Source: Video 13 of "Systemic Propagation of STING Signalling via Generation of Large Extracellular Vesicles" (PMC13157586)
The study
The authors use Drosophila larvae whose eye-antennal discs carry malignant clones (cells expressing oncogenic RasV12 and lacking the polarity gene scribble), and human cancer cell lines. They ask how such cells make large extracellular vesicles and test the roles of STING, JNK and FAK signalling.

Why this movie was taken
It is one of a set of movies of clone edges, comparing RasV12, scrib-/- clones with the same clones in which one gene is knocked down by RNAi. Here the gene is Fak (focal adhesion kinase; RNAi line from the Bloomington stock centre). The eye disc was dissected 7 days after egg laying and filmed alive ex vivo on a confocal microscope. Clone cells express GFP (green); unlabelled areas are black. Single panel, z-projection. The clock runs from 00:00 to 00:26 (h:min) over 27 frames, so about 1 min per frame; the stated duration is 30 min. Scale bar 10 µm.

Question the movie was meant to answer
How, if at all, does the edge of a Fak-knockdown clone move or change shape over about half an hour?

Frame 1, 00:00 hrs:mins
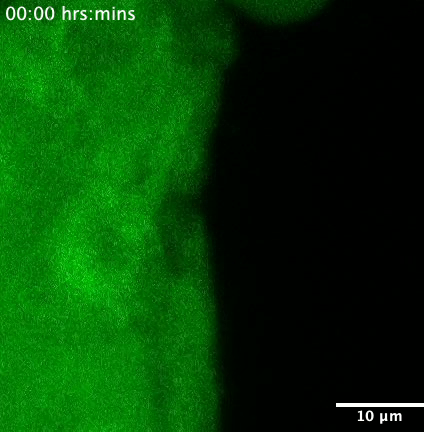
The clone here is a mass of eye-disc cells that carry oncogenic RasV12, have lost Scribble, and are depleted of Fak by RNAi. In a normal disc epithelium, Scribble helps keep apical and basolateral membranes distinct and cells in an ordered sheet. In other work on these tumours, losing it while Ras is active turns JNK signalling toward overgrowth and invasion. Fak couples integrin adhesion and Src signalling to actomyosin, so removing it could change how the border protrudes, blebs or sheds large vesicles; the movie tests that.

At the start, the cells form a continuous, GFP-filled mass in which individual outlines cannot be resolved, partly because the projection overlays cells at different depths. The border is mostly smooth, with no thin protrusions or small detached vesicles visible. It is interrupted by a dim indentation a few micrometres across, perhaps a gap between cells or an unlabelled cell, and by a low bulge near a rounded GFP-positive body about 10 µm wide, probably a neighbouring cell or lobe of the clone. Inside, GFP surrounds a dimmer centre, possibly a nucleus, vacuole or unlabelled cell. The dark side may be wild-type tissue or medium; GFP alone cannot say. One frame cannot show whether this border is quiet.

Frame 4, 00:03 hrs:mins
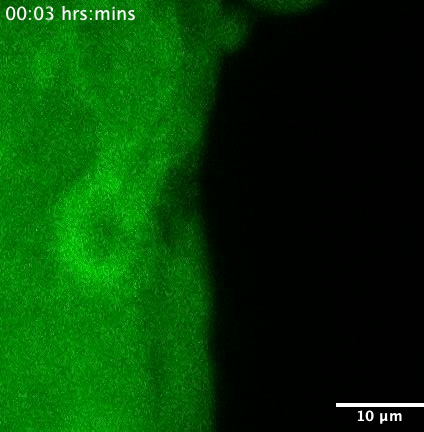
One small stretch of the clone edge pushes outward over these three minutes, while most of the border holds its shape. The low bulge beside the large rounded body becomes a distinct lobe about 3 µm across, projecting roughly 1-2 µm farther relative to the adjoining edge, with most of the change after the first minute. It remains attached, so no vesicle has been released. A rounded outline gained this quickly would fit a bleb, in which cytoplasm pushes out membrane where the actin cortex is weak or detached, but a cell rounding up or turning into view could look the same. If it is a bleb, Fak depletion has not abolished blebbing here, though knockdown may be incomplete.

The indentation, inner ring and rounded body shift together by about 1-2 µm, probably as the disc drifts, so this is not evidence of migration. The ring's sharper contrast may be a slight focus change.

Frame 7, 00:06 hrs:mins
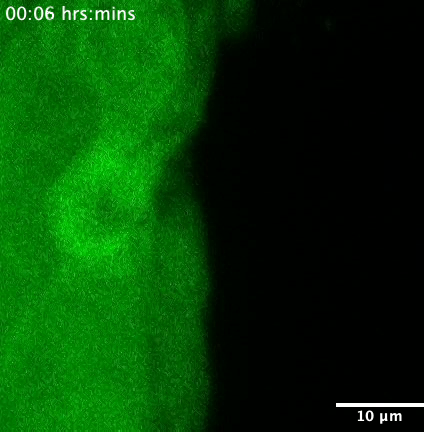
The clone border stays mostly quiet, and its cells hold together as one mass. The dim-centred ring moves about 2.5 µm along the border, but the indentation and lobe move only about 1.5 µm the same way. The disc is probably still drifting, yet the unequal shifts mean the tissue also bends, tilts or is squeezed a little as it moves; none of this requires cells to migrate. The large rounded body beyond the lobe is carried out of view by 00:05.

The lobe persists while carried toward the limit of the field, with no clear further growth, retraction or pinching off. In other cells, blebs usually inflate within tens of seconds and retract within a minute or two, so this persistence weakens the bleb reading and favours a stable bulge or a rounded cell, although a stalled bleb is possible.

The indentation opens more plainly onto the dark side, its flank receding perhaps 1 µm. Neighbouring cells may be separating slightly, but tilt or focus could do the same. A faint micrometre-sized speck off the border appears only at 00:06 and was not seen leaving a cell, so it is not evidence of vesicle release.

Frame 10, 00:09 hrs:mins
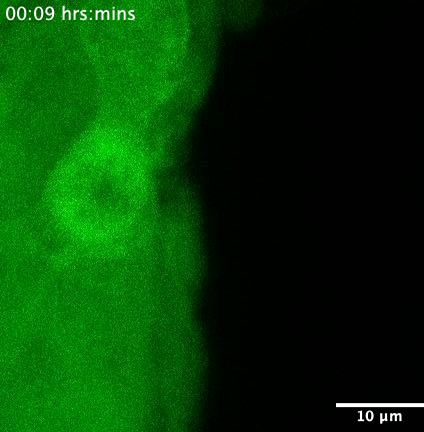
The clone edge changes contour in small, slow steps, but its cells stay joined. A second shallow notch deepens along the smooth border below the first, from about 0.5 µm at 00:06 to about 1 µm by 00:09, dividing this stretch into low, broad arcs. Cells there may be rounding or tensing at the surface, as actomyosin could do, or a tilt of the disc may expose a boundary between cells that already existed. The lower border also draws back about 0.6 µm, a slow loss of ground under way since the start.

The original indentation stays open through 00:08, then narrows by 00:09 as dim GFP-positive tissue fills its upper side, so the earlier hint of cells separating does not hold up. The ring closes into a nearly complete circle about 12 µm across while drifting about 2 µm; a rounded cell or a small group of cells around a space would fit, and focus may contribute.

The lobe stays attached and reaches about 1 µm farther out, too slowly for a typical inflating bleb, while its GFP dims by about a quarter as if it were leaving the sampled depth. Free GFP-positive specks about 1 µm across appear at 00:07 and 00:08, each in one frame only. They could be small vesicles or debris carried past; none is seen leaving the border.

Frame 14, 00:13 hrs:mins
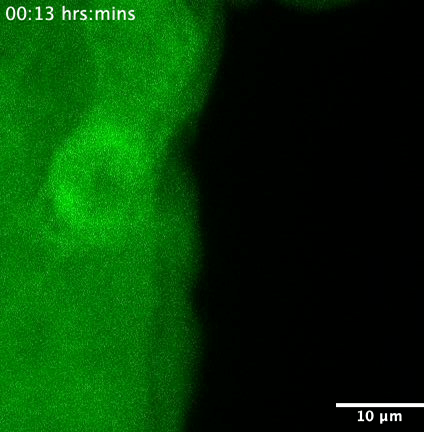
The clone's cells stay joined, and its edge still deforms only slightly and slowly, without clear blebbing or shedding. The second notch persists while shifting 1-2 µm along with the ring and first indentation. A notch this stable is probably a junction between adjoining cells or a fixed fold, not a transient contraction. The lower border draws inward by about 1 µm and its end now curves away. Tissue drifts along the border by only 1-1.5 µm and the cells just inside barely move inward, so new edge entering the view explains little of this; the outer layer is probably thinning, contracting or tilting out of projection.

The first indentation is again open on its upper side, so the narrowing at 00:09 was short-lived; tilt or focus explains it at least as well as cells closing a gap. The ring keeps its size, but its dim centre softens and its border-facing wall fades, as expected if a rounded cell or cavity lies at a slightly different depth.

The lobe has nearly left view. Beyond it, a broad, rounded GFP-positive surface, glimpsed at 00:10, is clear by 00:12-00:13. It sits where the large rounded body left view by 00:05, so it is probably the same body. Its return runs against the drift, so it may be growing, moving or coming into focus. With its base out of view, it could be attached tissue, a cell or a large vesicle.

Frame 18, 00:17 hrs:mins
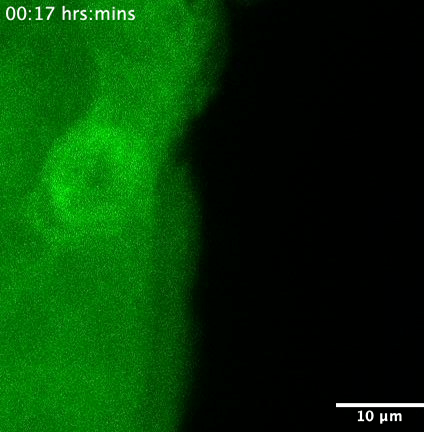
The clone's cells relax part of their border into a smoother contour while staying joined as one mass. The second notch shallows from about 1 µm to 0.5 µm or less between 00:14 and 00:16, leaving a gently curved margin, but a faint dent remains at 00:17 in about the same place. A junction or fold between cells can therefore still lie there, with local actomyosin tension easing or a small tilt hiding its depth; the movie has no actin or myosin marker to decide. The lower border's inward movement continues more slowly, by about 0.5 µm.

The first indentation stays in place but clears of dim GFP-positive tissue, exposing a sharper shoulder on its lower flank. That could be slight separation or rounding of neighbouring cells, or a change in depth. The ring shifts by less than 1 µm and keeps its size, so it shows no sign of dividing or being extruded.

The separate rounded surface stays until 00:15, then withdraws about 1 µm in a minute and leaves view by 00:17. The ring and the tissue beside the surface move much less than this, so simple drift does not account for its departure; the surface may have moved, retracted or tilted, and release cannot be inferred. No bleb inflates and no vesicle detaches from the visible border.

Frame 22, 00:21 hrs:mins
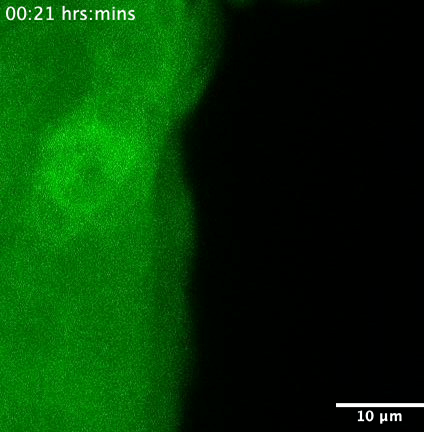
The clone's cells remodel the sharp cleft in their border into a shallow, smooth bay while staying joined. By 00:18 dim GFP-positive tissue fills the cleft's inner end. The small step on its upper flank lasts through 00:19, then smooths over by 00:21 as the lower shoulder flattens. The separation of neighbours I suggested at 00:17 therefore does not progress. Cells may be spreading across the gap, or tension may be easing; a slight tilt or focus change could also bring tissue below the cleft into the projection.

The ring moves about 1 µm inward and along the border, and the adjacent edge also recedes by roughly 1 µm, so drift explains much of the retreat. Its wall becomes less even, but it neither divides nor leaves the mass.

Beyond the border, a sliver of the separate rounded surface shows again at 00:21, so it has not been lost, though its attachment remains hidden. The visible border forms no clear bleb and releases no vesicle.

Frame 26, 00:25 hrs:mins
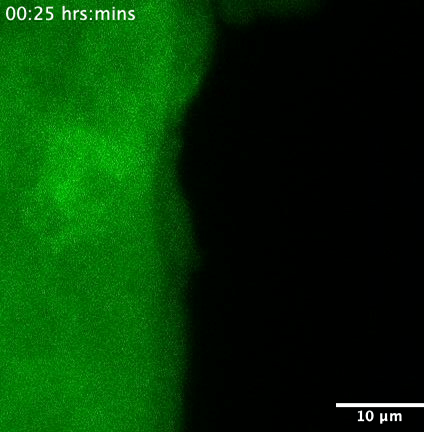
The clone's cells stay joined and make one small new change at their border: the shoulder below the bay sharpens into a dim bump. It stands about 1-2 µm above the edge just beneath it. Most of this appears between 00:24 and 00:25, so it could be the start of a bleb or a local contraction beside it, but a single frame cannot exclude tilt. The bump remains attached.

The ring is nearly closed at 00:22, then loses its lower wall by 00:23, leaving an arc and a brighter patch. A cell or cavity leaving the sampled depth is more likely than wall breakdown, and no daughter cells appear.

Beyond the border, GFP-positive tissue returns as two low lobes by 00:23 and extends about 2 µm into view by 00:25. The nearer one lies where the early lobe was and the broader one where the large rounded body was, so these are probably the same structures. The ring moves back by only about 0.5 µm and the tissue beside the lobes by less than 1 µm, so drift explains part of the return at most; local movement, growth or a change of depth must add to it. Their attachment is still hidden, and no vesicle is seen leaving the clone.

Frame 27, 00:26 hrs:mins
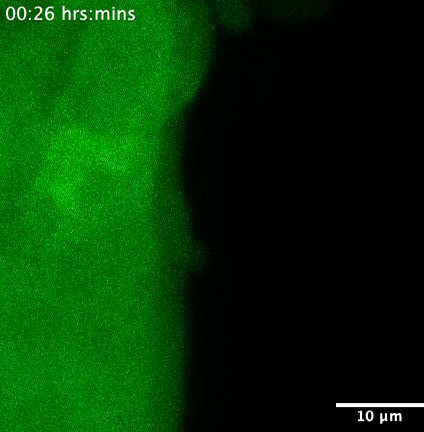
The clone's cells carry the bump at their border one step further in this last minute. It rounds into a dim knob about 3-4 µm across that stands roughly 2 µm above the edge below it, with a new constriction on its upper side. Persistence into a second frame makes a single-frame fluctuation less likely. A bleb, pushed out by cytoplasmic pressure where the cortex is weak, would fit, but so would a rounding cell or tissue tilting into view. The movie ends with the knob attached, so whether it retracts or sheds is unknown.

The nearer lobe of the separate tissue reaches about 1 µm farther in while the knob and ring stay put, which again points to local movement or a depth change there.

Over 26 minutes, this Fak-depleted edge makes small, mostly slow deformations on top of a gradual retreat, about 4 µm along its lower part and 2-3 µm elsewhere, with no sustained advance and no observed vesicle release. Tissue thinning or contraction could cause the retreat, but so could a slow tilt. Tying this behaviour to Fak requires the control clones.

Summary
RasV12, scrib-/- cells lack a polarity gene that helps keep an epithelium ordered. Fak normally couples integrin adhesion to Src and actomyosin, so depleting it could alter protrusion, blebbing or vesicle shedding. Here the GFP-positive cells stayed joined as one mass, and their border deformed in small steps while slowly losing ground. A lobe rose by 00:03, dimmed, left view after about 00:15 and probably returned in the last minutes. A second notch deepened between 00:06 and 00:09, shallowed to about half by 00:15 and then persisted as a faint dent. The original cleft opened and narrowed, then became a shallow bay by 00:21. Shifting actomyosin tension could produce such changes, but so could tilt, and no marker separates them. From 00:25 to 00:26 a knob 3-4 µm across formed and remained attached.

A ring-like internal structure moved roughly 8 µm along the border, mostly in the first 13 minutes, and 1-2 µm inward. Tissue above it moved only about half as far, so the disc did not simply drift as a rigid sheet. Over the movie the lower border receded about 4 µm and the rest 2-3 µm. No vesicle visibly left the clone; a few free specks about 1 µm across passed at 00:06-00:08, of unknown origin.

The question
The movie answers partly. The Fak-depleted edge does move and change shape, but modestly: it forms low lobes, notches and a bay over minutes (00:03, 00:09, 00:15, 00:21), plus one faster knob (00:25-00:26). It does not advance into the dark area; it retreats gradually, fastest along the lower part before about 00:15, where the cells just inside hardly move and drift therefore contributes little. I saw no repeated blebbing and no release, although small vesicles could be missed at one frame per minute, and the knob's fate is unknown.

The paper's companion movies urge caution about Fak. The edge of the RasV12, scrib-/- tumour without knockdown carries thin looping filaments and small nubs, which this edge lacks. Yet a clone with the other Fak RNAi line puts out filaments and rounded knobs that come and go within a minute or so. Quietness is thus not shared by both Fak lines; clone, region or knockdown strength may matter, and one clone of each cannot decide.

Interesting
The final knob may mean that some bleb-like activity survives Fak depletion, through residual Fak or a Fak-independent route; the livelier edge of the second Fak line makes this more plausible. I am fairly sure a projection appears, but unsure it is a bleb. Faster, longer imaging with membrane and myosin markers would show whether it inflates, recruits cortex, retracts or sheds.

A dimmer strip along the lower border narrows from about 7 to 3-4 µm between 00:00 and 00:26. It could be a thin layer of cells contracting or being pulled inward, but confidence in the cause is low because tilt changes projected thickness and its inner boundary barely moves while the ring does. Single optical sections with membrane and nuclear markers, and landmarks for drift correction, would test this.

The ring, about 12 µm across, becomes an arc after 00:22. It could be a rounded cell, or cells around a cavity, an engulfed cell or an unlabelled neighbour. The ring itself is clear; its identity is not. Nuclear, membrane and cell-death markers with full z-stacks would distinguish these.

